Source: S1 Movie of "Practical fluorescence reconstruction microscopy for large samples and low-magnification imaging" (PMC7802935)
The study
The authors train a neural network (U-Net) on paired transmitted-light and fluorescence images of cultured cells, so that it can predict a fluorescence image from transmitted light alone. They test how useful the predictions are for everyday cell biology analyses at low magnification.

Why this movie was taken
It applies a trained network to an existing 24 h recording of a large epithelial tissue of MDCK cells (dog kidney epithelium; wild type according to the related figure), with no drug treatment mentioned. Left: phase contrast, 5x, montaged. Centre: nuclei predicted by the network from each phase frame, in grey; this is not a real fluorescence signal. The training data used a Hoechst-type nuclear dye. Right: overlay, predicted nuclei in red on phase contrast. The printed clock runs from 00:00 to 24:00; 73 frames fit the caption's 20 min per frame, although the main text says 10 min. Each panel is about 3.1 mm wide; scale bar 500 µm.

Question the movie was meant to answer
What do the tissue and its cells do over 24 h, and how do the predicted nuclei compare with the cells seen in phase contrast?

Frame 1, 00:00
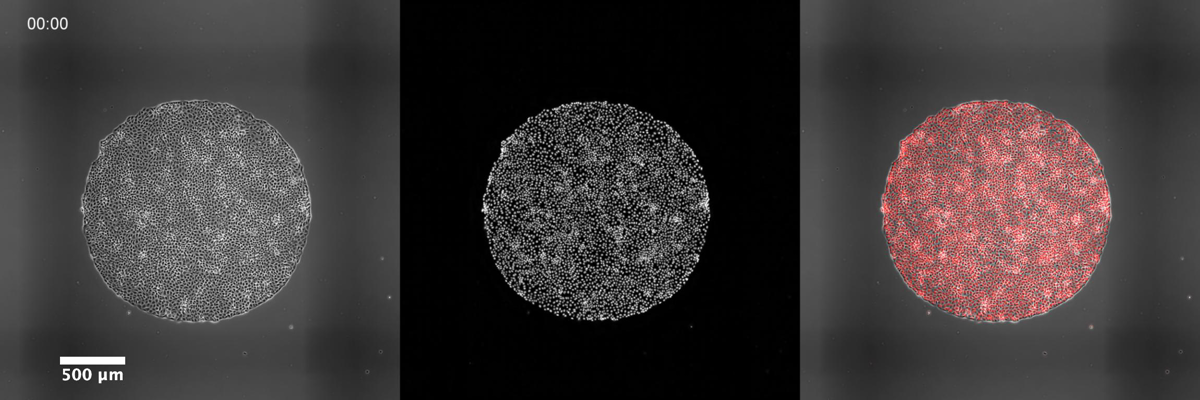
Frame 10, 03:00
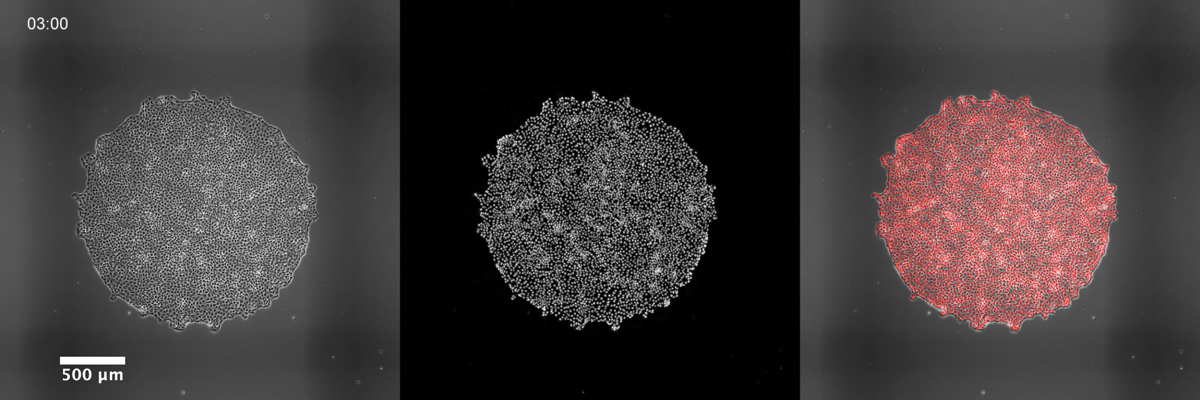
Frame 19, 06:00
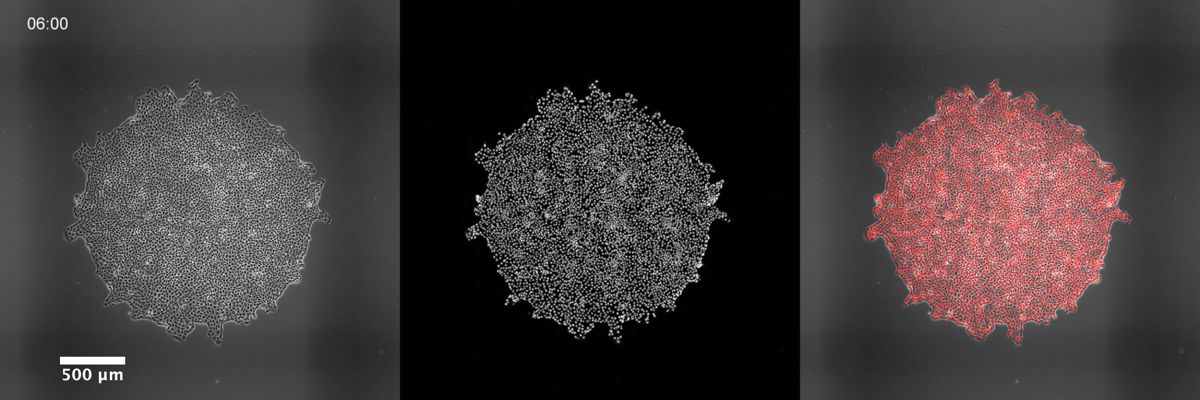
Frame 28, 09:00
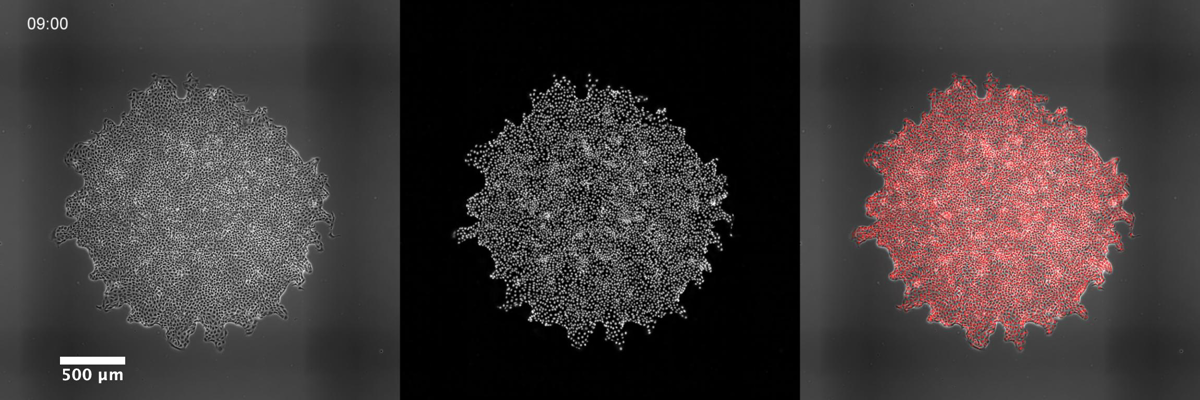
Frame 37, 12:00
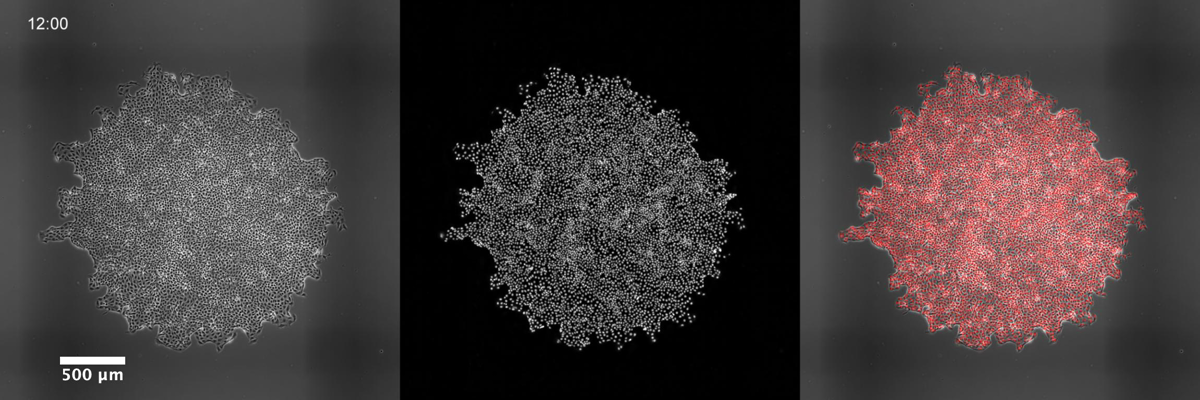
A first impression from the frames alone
Bright, crowded rim patches sit where two of the strongest early outgrowths emerge. Seen: at the start the upper-left rim carries a compact patch of strong predicted-nucleus signal, and the right rim carries phase-bright patches. The upper-left bump becomes the furthest-advanced site by 03:00, and the right rim produces a prominent finger pair. A bright patch stays behind the right-hand outgrowth for hours. Inference: local crowding or piled-up cells may set where the rim breaks out, by pushing from behind or supplying followers, so the leader at the tip may be partly a consequence. Counterexamples: the left, top and bottom fingers have no equally clear bright precursor, so this could be one of two routes to a finger, or chance.

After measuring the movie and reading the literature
Bright rim patches poorly predict tissue fingers
In one spreading sheet of kidney cells, one of two bright rim patches lies where an outgrowth forms and the other lies beside its outgrowth, and across the whole rim brightness does not predict outgrowth better than chance.

The question is whether crowded spots at the edge of an epithelial island choose where it later sends out fingers. This is one island, and true nuclear density, cell height and stress cannot be measured here, so cause is untested from the outset.

Both bright patches are real. The right one is by far the strongest on the rim in predicted nuclei and phase and lasts nine hours; the upper-left one is strong in predicted nuclei, ordinary in phase, and gone by about 05:00.

Their relation to outgrowths differs. At the upper left the finger, the most advanced at 03:00, stands 150-180 µm along the rim from the patch, past a notch present at the start; tracing its tissue back leads to its own site, not to the patch. By 06:00 the patch is an average stretch of rim. On the right the patch does coincide: the rim advances there early and its tissue traces back to the bright patch. The two fingers later part around a bright spot left in the bay. So 1 of 2 patches coincides. The right fingers rank only seventh and eighth by sector advance at 03:00, though higher by distance from the island centre.

Across the whole rim, starting brightness does not predict advance beyond rotated controls (0 of 24 overlapping tests; r 0.20-0.32 at 03:00 and 06:00), and little remains without the two patches (0.09-0.16). Following tissue rather than position gives the nearest to a link: r about 0.35, p 0.06-0.07 for predicted nuclei. Correlations are almost all positive, and a true r of 0.3 would be detected only a third of the time. A strong rule is unlikely; a weak bias is open. The same method readily shows that early advance predicts later advance (r 0.66-0.83, p 0.008).

Crowding itself is not shown. Counts of predicted nuclei are not raised in either patch at the start, but predictions merge on the right, so true density there is unknown. A flank effect (p about 0.03) was chosen after looking, has no significant contrast with patch centres, and is contradicted by the right patch at 03:00. S2, with real nuclei, has two fingers and mixed correlations.

The source paper shows this island in Fig 2 but does not analyse its rim. Published MDCK work reports follower cells selecting leaders by pulling and unjamming, and early fingers are normal in such expansions. Chance proximity, with a weak bias not excluded, is the best reading.

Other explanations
1. Crowding or piled cells promote outgrowth, weakly or at some sites (original), about 20%. For: right patch tissue becomes outgrowth; positive r near threshold. Against: upper-left finger does not come from its patch; counted predicted nuclei in the outer 120 µm at frame 1 are not raised (right 1215/mm2, 12th percentile; upper left 1414, 58th; rim mean 1381); count density against advance r = -0.08 to 0.22, 0 of 12 significant. Contrary or limiting: counting fails where predictions merge, as on the right; right count rises to 1520/mm2 (72nd percentile) by 03:00; finger sites are mixed (154° 5th, 280° 94th percentile).
2. Patches hold the rim and fingers form at their flanks, about 8%. For: flanks of seven bright peaks exceed rotated controls (51 vs 42, 110 vs 90, 172 vs 145 µm; p = 0.03-0.04). Against: post hoc, uncorrected; flank-minus-centre p = 0.10-0.23; centres at or above average; right patch coincides at 03:00.
3. Initial outline irregularity sets sites, about 7%. For: notch by the upper-left finger. Against: residual outline r = -0.41, p = 0.18-0.25; concavity r = 0.02-0.05.
4. Another unmeasured cause, such as stress or substrate, about 5%.
Drift or segmentation artefact rejected: drift 0.25 px or less, contours follow the edge.

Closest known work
Nearest: PMC6110746 (opened at passages). Same: MDCK released from confinement; something behind the rim marks leader sites in advance. Differs: high traction and tensile stress 2-6 layers behind, followers more elongated in shape index (unjamming-like) and pulling; not bright crowded patches pushing.
PMC7498264 (opened at passages): large MDCK circles; fingers emerge in the first 20 h and are linked to edge-speed overshoot; no local predictor in the passages read.
PMC4831833 (opened at passages): leader-like speed peaks about every 125 µm in cross-shaped MDCK islands; actomyosin cable and geometry.
PMC6304124 (abstract only): active-fluid fingering of a droplet.
Left as new: nothing established; only the untested question of whether bright rim patches weakly bias finger sites.

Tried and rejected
Phase-texture mask overshot the rim; replaced by a predicted-nucleus mask. My first reading, that both patches sit beside their fingers, was narrowed to 1 of 2 after back-tracing. Also tested: three depths, three predictors, four horizons, later start frames, leaving patches out, tip and sector advance, outline, concavity, nearest-finger distance, flanks. Phase peaks show no closeness to fingers (p = 0.57-0.79). Best small angular lags raise brightness r to at most 0.37, peak-count r to 0.42, but choosing the best lag inflates r. Only the post-hoc flank test passes 0.05 outside the positive controls.

